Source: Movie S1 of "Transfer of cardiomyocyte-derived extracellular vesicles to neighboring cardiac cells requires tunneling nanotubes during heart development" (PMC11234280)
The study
The authors made reporter mice in which Cre switches on CD9-EGFP in cardiomyocytes, to label the extracellular vesicles (EVs) these cells make. They ask whether and how the vesicles pass to other heart cells, in the postnatal heart and in culture.

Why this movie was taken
It is the live-imaging part of the work on how neonatal cardiomyocytes and neighbouring cells exchange EVs, including a possible role for thin cell-to-cell tubes (tunneling nanotubes). It shows living primary cardiac cells in culture, apparently from neonatal Tnnt2-Cre; double-floxed inverted CD9/EGFP mice; no drug treatment is mentioned. Green is EGFP, fused to the EV marker CD9; grey appears to be transmitted light. The caption names an EGFP+ cardiomyocyte and a recipient cell of EGFP- origin; no other marker identifies cell types. Single panel, 40 frames. The methods describe live imaging on an Olympus FV1000MPE multiphoton microscope. Frame interval, total time and scale are not given.

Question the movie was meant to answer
Where is the EGFP signal in and between neighbouring living cells, and does its position change over time?

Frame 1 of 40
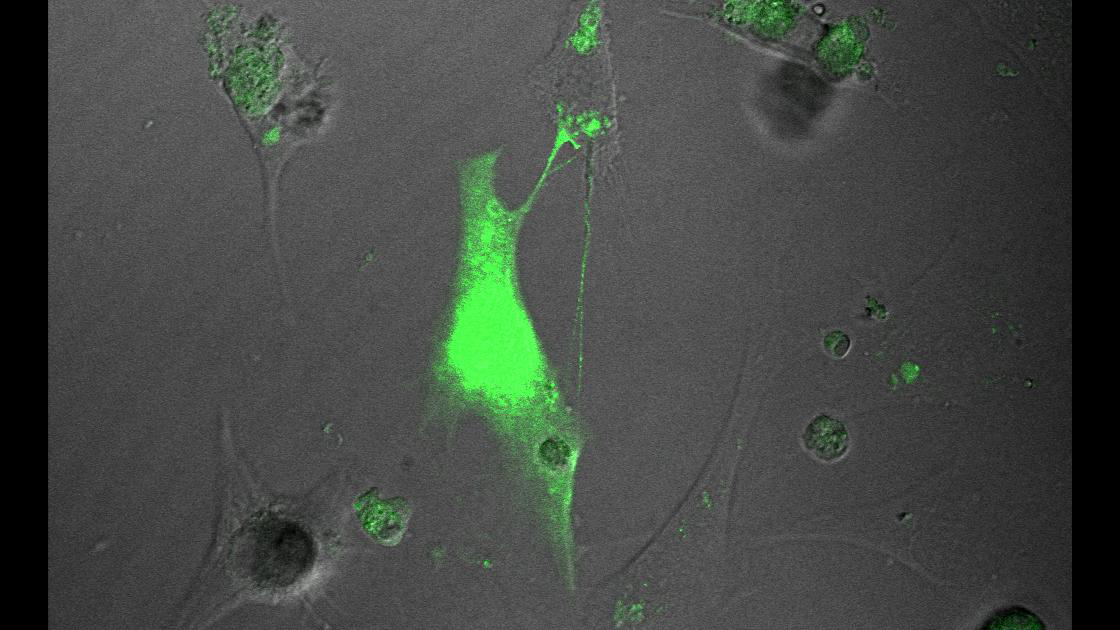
The brightly labelled cell is most likely the caption's EGFP+ cardiomyocyte. Tnnt2-Cre has flipped the CD9-EGFP cassette into its expressed orientation there, so this cell makes the fusion protein itself. CD9 is a tetraspanin that, in other cells, sits in the plasma membrane and endosomes and leaves on vesicles shed from the surface or released from multivesicular bodies. Signal fills the body, probably around the nucleus where the cell is thickest, but saturation hides the compartments inside, while the thinner arms look granular.

A slender branch from one arm reaches a flat neighbour, which is probably the recipient. It already ends in short prongs, and a fine side strand leaves it below the tip to meet the neighbour separately. The neighbour has almost no diffuse signal, only bright clumps, most of them gathered where the branch arrives. This fits acquired CD9-bearing membrane better than expression of its own, though low expression is not excluded.

A second, finer thread runs from a tapered process of the neighbour and splits into two beaded strands that both fade close to the cardiomyocyte's lower flank. Fine unlabelled fibres trail from the neighbour's edge beside it, so the thread may be a retraction fibre left as the cells moved apart; a tunneling nanotube is also possible, since one frame cannot show continuity or open ends.

Rounded cells and debris also glow, perhaps partly from autofluorescence. Transfer itself is not yet shown.

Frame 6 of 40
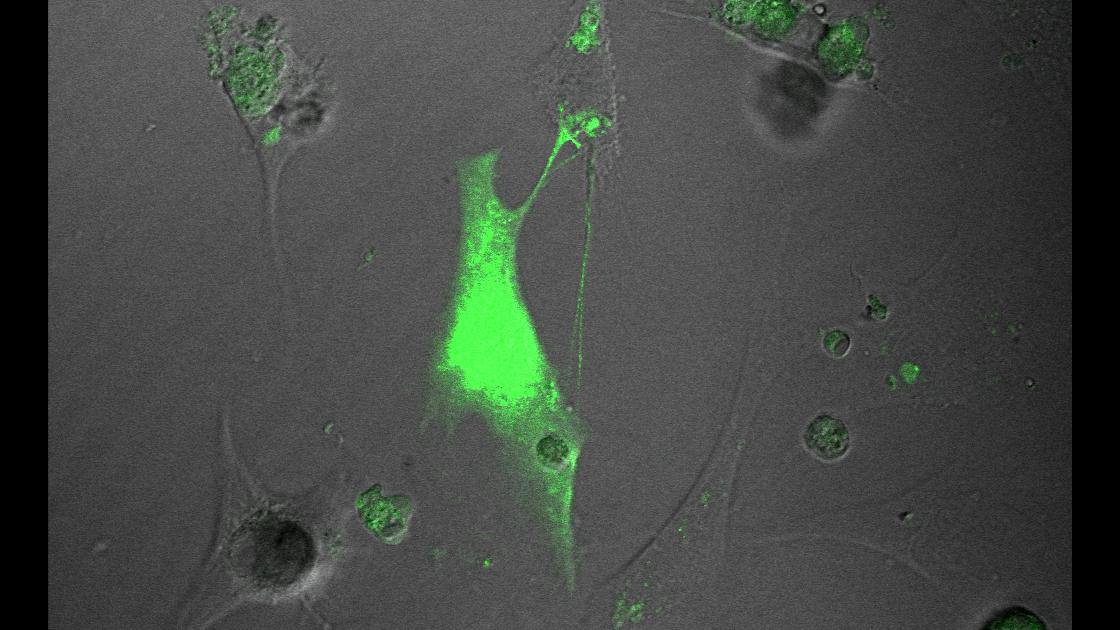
The cardiomyocyte and its neighbour keep their connections through this interval, with no visible directed transfer of CD9-EGFP between them. The branch stays joined to the same site on the neighbour, so this contact is not just a passing touch. The brightest bead near the lower end of the finer thread holds its place throughout, which suggests a local membrane swelling or stalled vesicle rather than cargo in steady transport. Quick back-and-forth movement between frames could still be missed.

The neighbour's CD9-EGFP clumps shift slightly around the branch tip but remain gathered there. This probably reflects small membrane or endosome movements; nothing shows that new material has arrived. The cardiomyocyte's thin margin, on the side away from the thread, is remodelling modestly, with fine fibres beyond a more angular edge, probably from slow retraction of a spread lamella. The cell does not visibly shorten, so these frames give no evidence of contraction driving the vesicles.

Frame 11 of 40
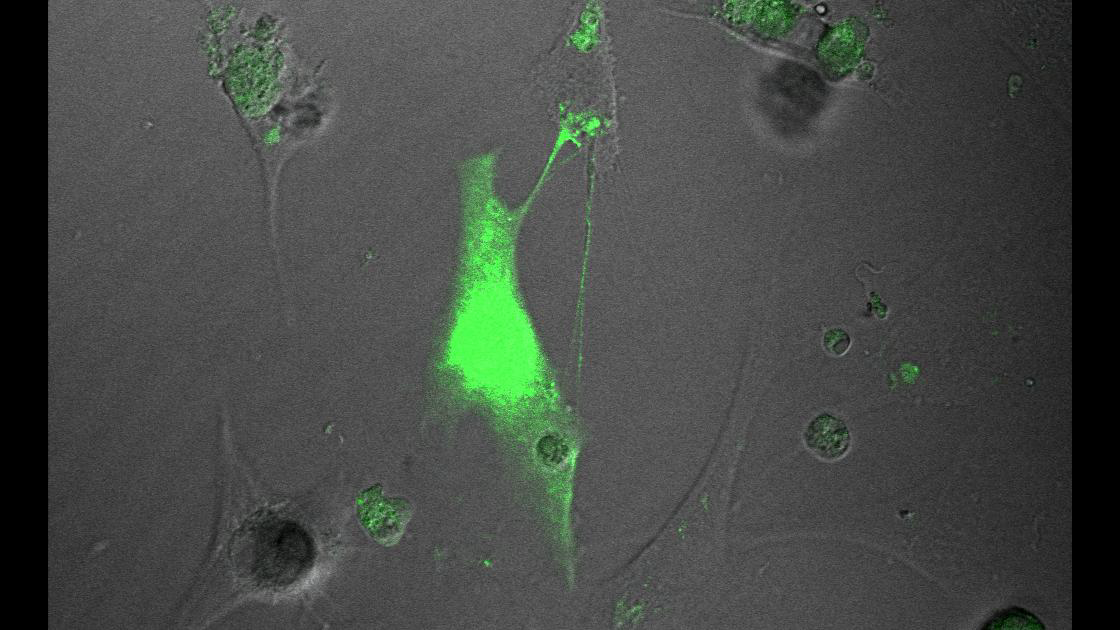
The cardiomyocyte keeps both links to its neighbour, and CD9-EGFP is rearranged locally rather than visibly passing along them. The finer thread still splits into two strands, and both still run to the cardiomyocyte's lower flank. Two beads, one partway down and the other near the end of the outer strand, hold their positions. Steady cargo would have moved, so these are more likely fixed swellings, adhesion points or stalled vesicles. The strands stay nearly straight below the fork, as expected of membrane held under tension at both ends, but a nanotube and a retraction fibre would both look like this.

The activity is at the branch tip, where the labelled membrane and neighbouring clumps change shape while staying within the same small region. Membrane ruffling or endosome movement at the contact could explain this; uptake of new vesicles is possible but not shown.

In the cardiomyocyte's upper arm, a small CD9-EGFP ring seen since the start stays near the base of the branch, probably the limiting membrane of a large endosome or vacuole. That fits CD9 residing on internal membranes.

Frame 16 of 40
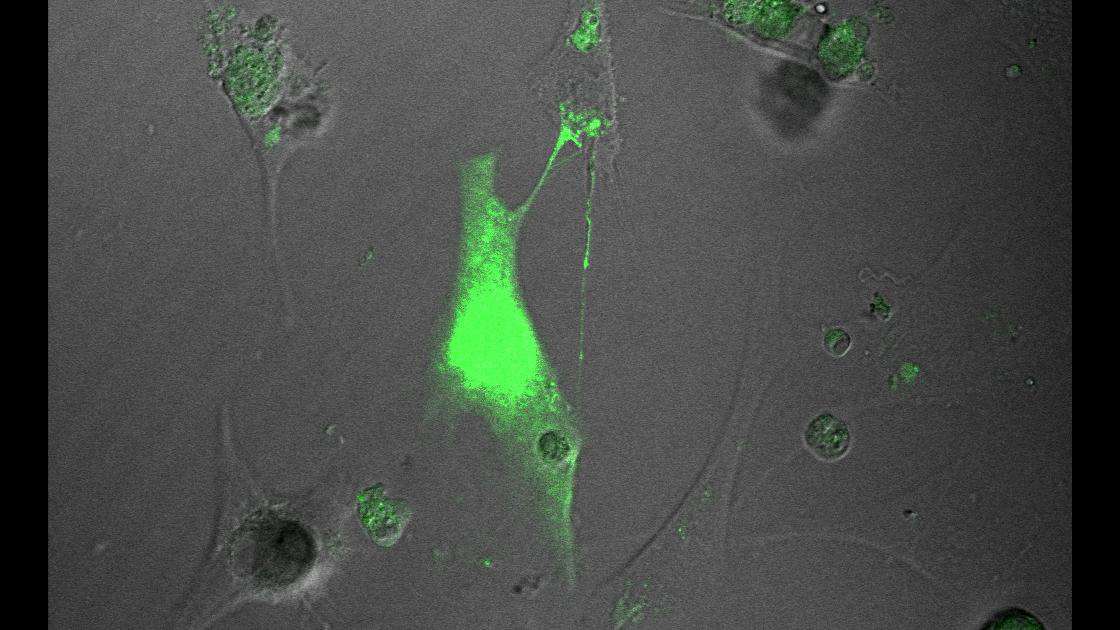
One of the finer thread's two strands snaps, the clearest change in CD9-EGFP so far. Between frames 11 and 12 the strand running nearest the cardiomyocyte disappears along its whole free length. In the same step a swelling appears on the shared part of the thread, just on the neighbour's side of the old fork, and a short labelled spur appears on the cardiomyocyte's flank where the strand had ended. The simplest reading is that the strand broke near the cardiomyocyte: its long end sprang back about half the thread's visible length toward the neighbour and its short stump sank into the cell margin, where the spur fades over the next frames. The break itself falls between frames, so release of an attachment is also possible.

The swelling first looks like a small ring, as if slack membrane had ballooned around a dim lumen, then condenses into a compact bead at the recoiled end. The stretch between bead and neighbour brightens and stays slightly wavy, because it now holds the retracted membrane beside the intact strand. Beyond the bead only that second strand remains, thin and straight, with its lower bead in place. The thread's total signal barely changes, which fits redistribution of existing membrane rather than arrival of a vesicle.

The bead then creeps slightly toward the neighbour. The main branch contact and the neighbour's clumps persist with little change.

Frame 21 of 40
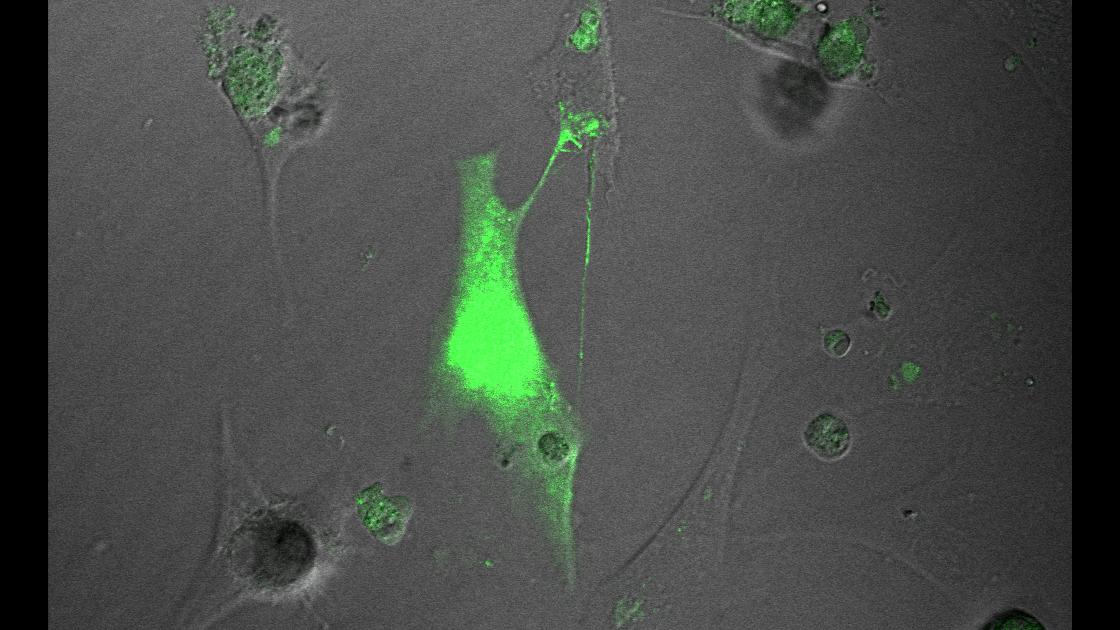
The recoiled strand end keeps relaxing toward the neighbour. Its compact bead draws out into a slim, elongated swelling, the stretch on the neighbour's side gains further CD9-EGFP, and the thick-to-thin step creeps the same way. Slack membrane is probably spreading along the stretch as tension evens out; a discrete vesicle in transit would more likely keep its shape and travel. The step persists because two strands probably lie together on the neighbour's side and only one continues beyond it. That remaining strand still carries its stationary lower bead, so the earlier break spared it and the thread still bridges to the cardiomyocyte's flank.

The branch contact changes abruptly too. Between frames 16 and 17 a fine new prong appears beside the branch's existing ones, reaching toward the neighbour's lower corner, while the side strand that had left the branch farther down is largely gone, leaving only a faint trace. That strand probably let go, or slid up the branch toward its tip, rather than the tip growing a new process. The neighbour's clumps stay gathered there and its body gains no diffuse signal, so contact persists without demonstrated delivery.

The neighbour's unlabelled margin next to the thread also extends a thin curled process, so the recipient is moving its own edge at the contact.

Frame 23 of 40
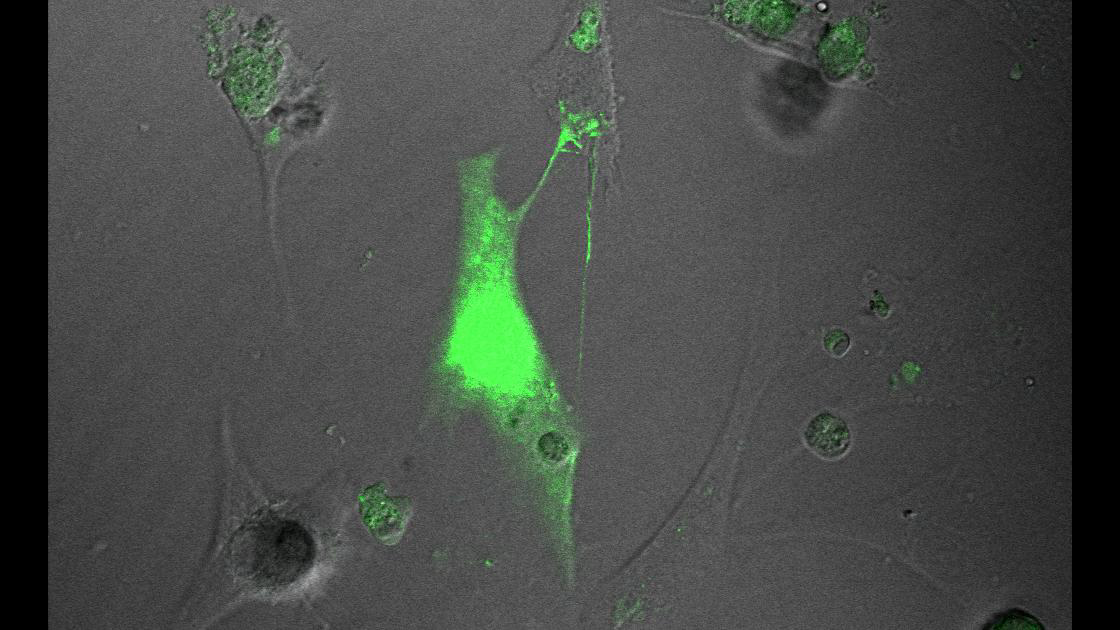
The finer thread is still remodelling, now along its remaining single strand. Its long-stationary lower bead dims and by now is barely distinct from faint beading along the thin stretch. The bead's membrane probably flattened into the strand or split into smaller pieces, although a small focus change could also dim it. No bright packet travels toward either cell. The bright stretch gains a little signal and its end edges slightly toward the neighbour, so labelled membrane may be drawn that way diffusely, but the bead's fate cannot be traced.

Meanwhile a dark particle reaches the cardiomyocyte's lower margin and moves over it toward the body, while nearby debris stays put. It entered from the edge of the field at about frame 15 and crossed open dish in the same direction at a similar pace before touching the cell. That makes a loose fragment drifting or rolling with the medium more likely than transport by the cardiomyocyte, although carriage by an unlabelled cell cannot be excluded. The particle carries no clear CD9-EGFP, so it says nothing about EV transfer. The forked branch contact and the neighbour's clumps persist.

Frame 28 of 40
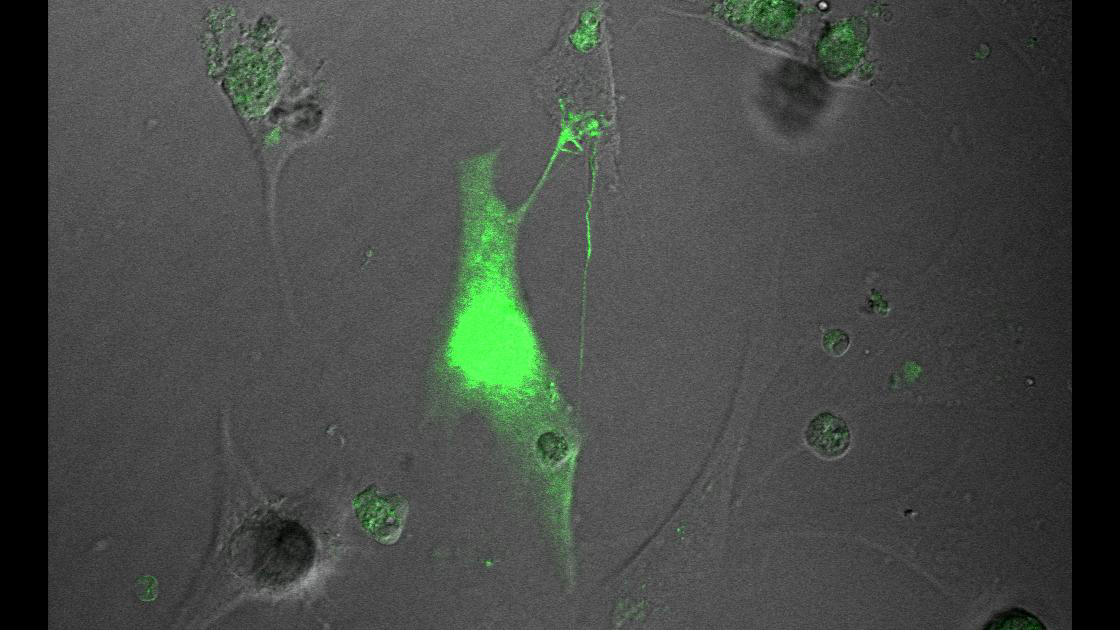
The finer thread has largely settled. Its two-strand stretch stays bright and gently wavy, and the step to the single strand edges only slightly closer to the neighbour, so the tension released by the break has probably nearly evened out. The remaining strand slowly dims and its lower bead stays as faint beading, partly from bleaching, since the cardiomyocyte's arm is fading too, and perhaps because membrane is drawn toward the brighter stretch. No packet is delivered. The forked branch contact and the neighbour's CD9-EGFP clumps persist, again without visible gain.

The dark particle passes across the cardiomyocyte's saturated body as faint dim spots that lie progressively farther toward the upper arm. It keeps the direction it had over open dish, and its pace is not clearly changed by the cell. This favours a fragment gliding over the cell surface, shading the signal beneath it, over a vacuole hauled through the cytoplasm by motors. A separate round body that has entered the field far from the cell moves the same way, as drift in the medium would cause. The CD9-EGFP ring near the branch base sharpens and then blurs without leaving its place, probably a large endosome shifting in focus; it does not enter the branch.

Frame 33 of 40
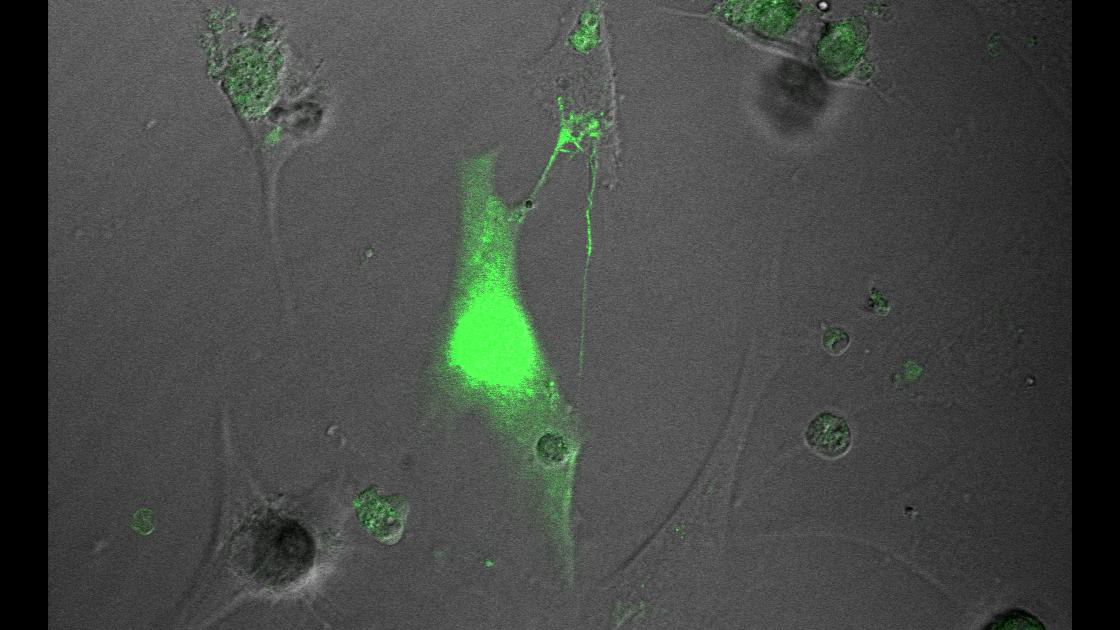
The dark particle comes off the cardiomyocyte's body at its thread-facing edge, passes beside the upper arm and lies over the base of the branch. It keeps nearly the same course as before, and its small sideways step at the branch base is no larger than its wandering over open dish, so the cell is probably not steering it along the branch. The round body far from the cell moves in the same general direction over these frames. Drift or rolling with the medium therefore explains the particle better than motors inside the cell, although brief adhesion to the surface is possible.

The particle has a dark core with smaller granules trailing it and no clear CD9-EGFP filling, and it is probably too large for a typical small EV. A cell fragment or other surface debris fits best. Its passage over the branch is no evidence that the branch is an open tube or carries cargo.

The cell-to-cell contacts themselves barely change. The bright stretch of the finer thread keeps its step, and the stretch nearest the neighbour holds somewhat more CD9-EGFP than before, so retracted membrane may still be creeping that way. The forked contact and the neighbour's clumps persist.

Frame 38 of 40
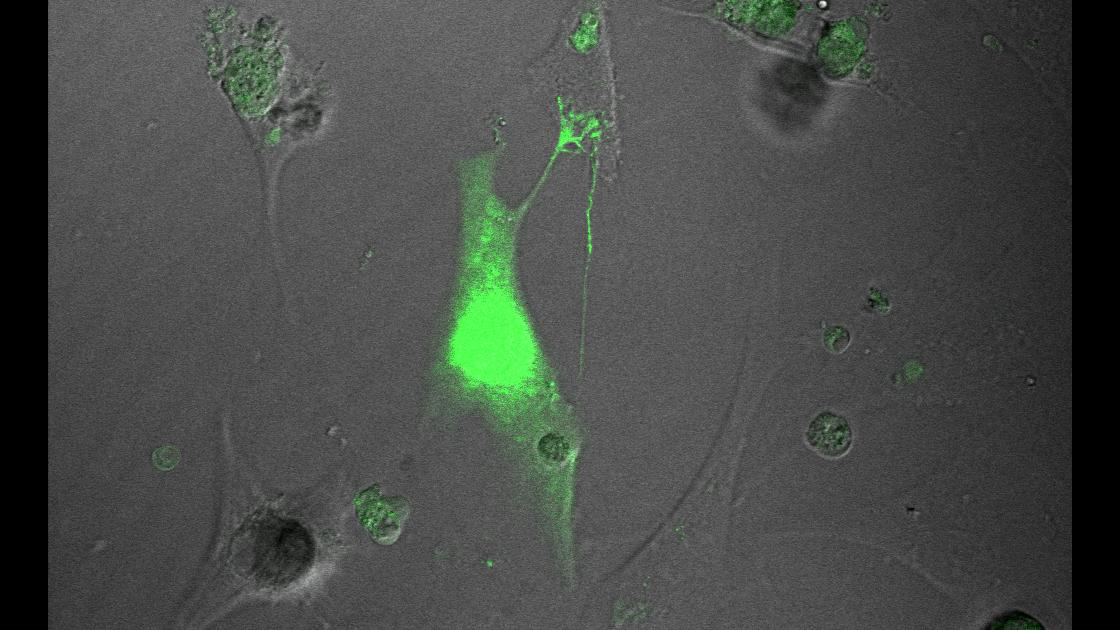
The dark particle leaves the cardiomyocyte near the branch base and continues on its own course rather than along the branch. It crosses the unlabelled gap between branch and upper arm, passes the arm's tip and ends beyond the cell, still as a dark core trailed by loose granules. It is probably surface debris or a cell fragment carried over the cell by the medium. The free round body elsewhere moves in broadly the same direction, which supports flow, although an unlabelled cell could still be involved. The granules' faint specks of signal could be autofluorescence or picked-up CD9-EGFP membrane.

As the particle departs, the granular bulge at the branch base goes too, leaving a smooth, straight strand, so the bulge was probably part of the same object. The branch remains attached, its forked tip and the neighbour's CD9-EGFP clumps rearrange only slightly, and the finer thread keeps its thick-to-thin step. The contacts are stable, but no labelled cargo visibly crosses them.

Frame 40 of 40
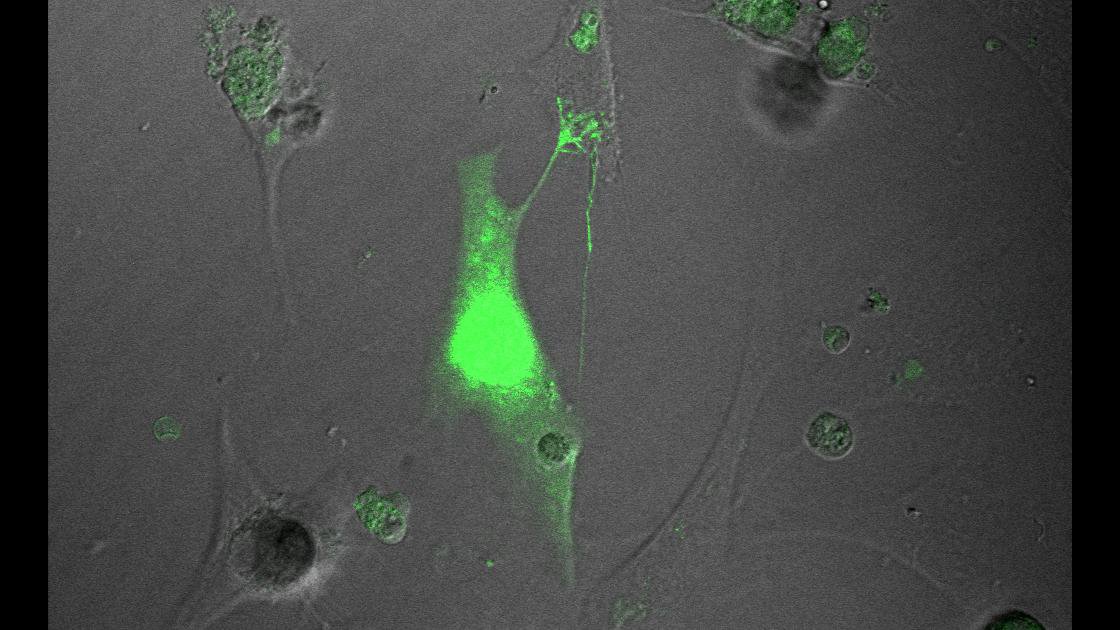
The cardiomyocyte and its neighbour end the movie still joined by both contacts, with no visible delivery of CD9-EGFP into the neighbour's body. The forked branch tip stays on the neighbour with only slight rearrangement of its prongs and the clumps around them. The finer thread keeps its bright stretch, abrupt step and single thin remainder. These are lasting membrane contacts, but persistence does not show that either is an open tunneling nanotube.

The dark particle moves farther from the cardiomyocyte's upper arm, with its core and a trailing piece still together. A free round body far from the cell shifts in a similar direction while its outline tumbles, which strengthens flow in the medium over motor-driven transport.

Overall, CD9-EGFP sits in the cardiomyocyte, along both contacts and in clumps on or in the neighbour. The neighbour's clumps have faded by about a third since the start, much like the cardiomyocyte's upper arm, which points to bleaching without net gain. On the thread, by contrast, the stretch nearest the neighbour has brightened despite bleaching, so labelled membrane has shifted toward that cell after the strand broke. The clumps were probably acquired before filming, but small vesicles passing below resolution or between frames remain possible.

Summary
The cardiomyocyte most likely makes CD9-EGFP itself and sends this membrane protein into its body, arms and a slender branch touching a flat neighbour. The neighbour lacks clear diffuse signal but carries labelled clumps, mostly at the contact, so it probably acquired them before filming. A finer labelled thread runs from the neighbour and at first splits into two strands that reach the cardiomyocyte's lower flank; which cell made it is unresolved.

Frames 1–11 show stable contacts with small local rearrangements. Between frames 11 and 12 one of the two strands disappears. A ring-like swelling forms at once near the old fork and a short spur appears on the cardiomyocyte's flank, so the strand probably broke near that cell and sprang back. The swelling condenses into a bead, then draws out into a bright stretch ending at an abrupt step that lasts to frame 40; the other strand stays, though its bead fades by frame 23. Between frames 16 and 17 a side strand of the branch is mostly lost as a new prong appears at the branch tip. A dark particle enters the field at frame 15, passes over the cardiomyocyte and is beyond it by frame 38; it was probably debris moved by flow. Frame intervals are not given, so rates are unknown.

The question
The movie answers this partly. CD9-EGFP lies in the cardiomyocyte, along both connections, and in clumps on or in the neighbour, as frame 1 already shows. Its position changes mainly on the finer thread: after the break, signal leaves the half nearer the cardiomyocyte and builds up on the neighbour's side, with little change in the thread's total. At the branch tip the prongs rearrange. No labelled packet visibly crosses from cell to cell, and the neighbour's clumps fade about as much as the cardiomyocyte's upper arm, so they show no net gain. The movie supports lasting labelled contact, and shows that a broken strand can leave labelled membrane on the recipient's side. It does not show uptake, open nanotubes or the recipient's identity; small or fast vesicles could be missed.

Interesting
1. One strand is lost and its membrane recoils toward the neighbour (frames 11–12). I am confident of the loss and of the swelling that comes with it; that it snapped at the cardiomyocyte is inferred. If common, breakage could hand CD9-bearing membrane to a neighbour without vesicle release or an open tube. Local swellings of retraction fibres can also mature into migrasomes with tetraspanin help [PMC9950420], but this one flattened instead. Faster imaging, laser cutting of single strands, and different membrane labels in the two cells would test this.

2. The thread may be a retraction fibre rather than a nanotube, since fine unlabelled fibres trail from the neighbour's edge beside it. In a neuronal cell line, raising CD9 increased the share of cells joined by nanotubes [PMC11383530], so the reporter itself might stabilise such links. Actin and substrate-adhesion imaging, electron microscopy, and a membrane reporter without CD9 would separate these.

3. The neighbour's clumps concentrate at the contact, with another group farther away. Contact-based uptake or left-behind branch membrane is plausible; low expression or autofluorescence is possible. Testing Cre recombination, spectral imaging, surface quenching and endosome markers would distinguish them.

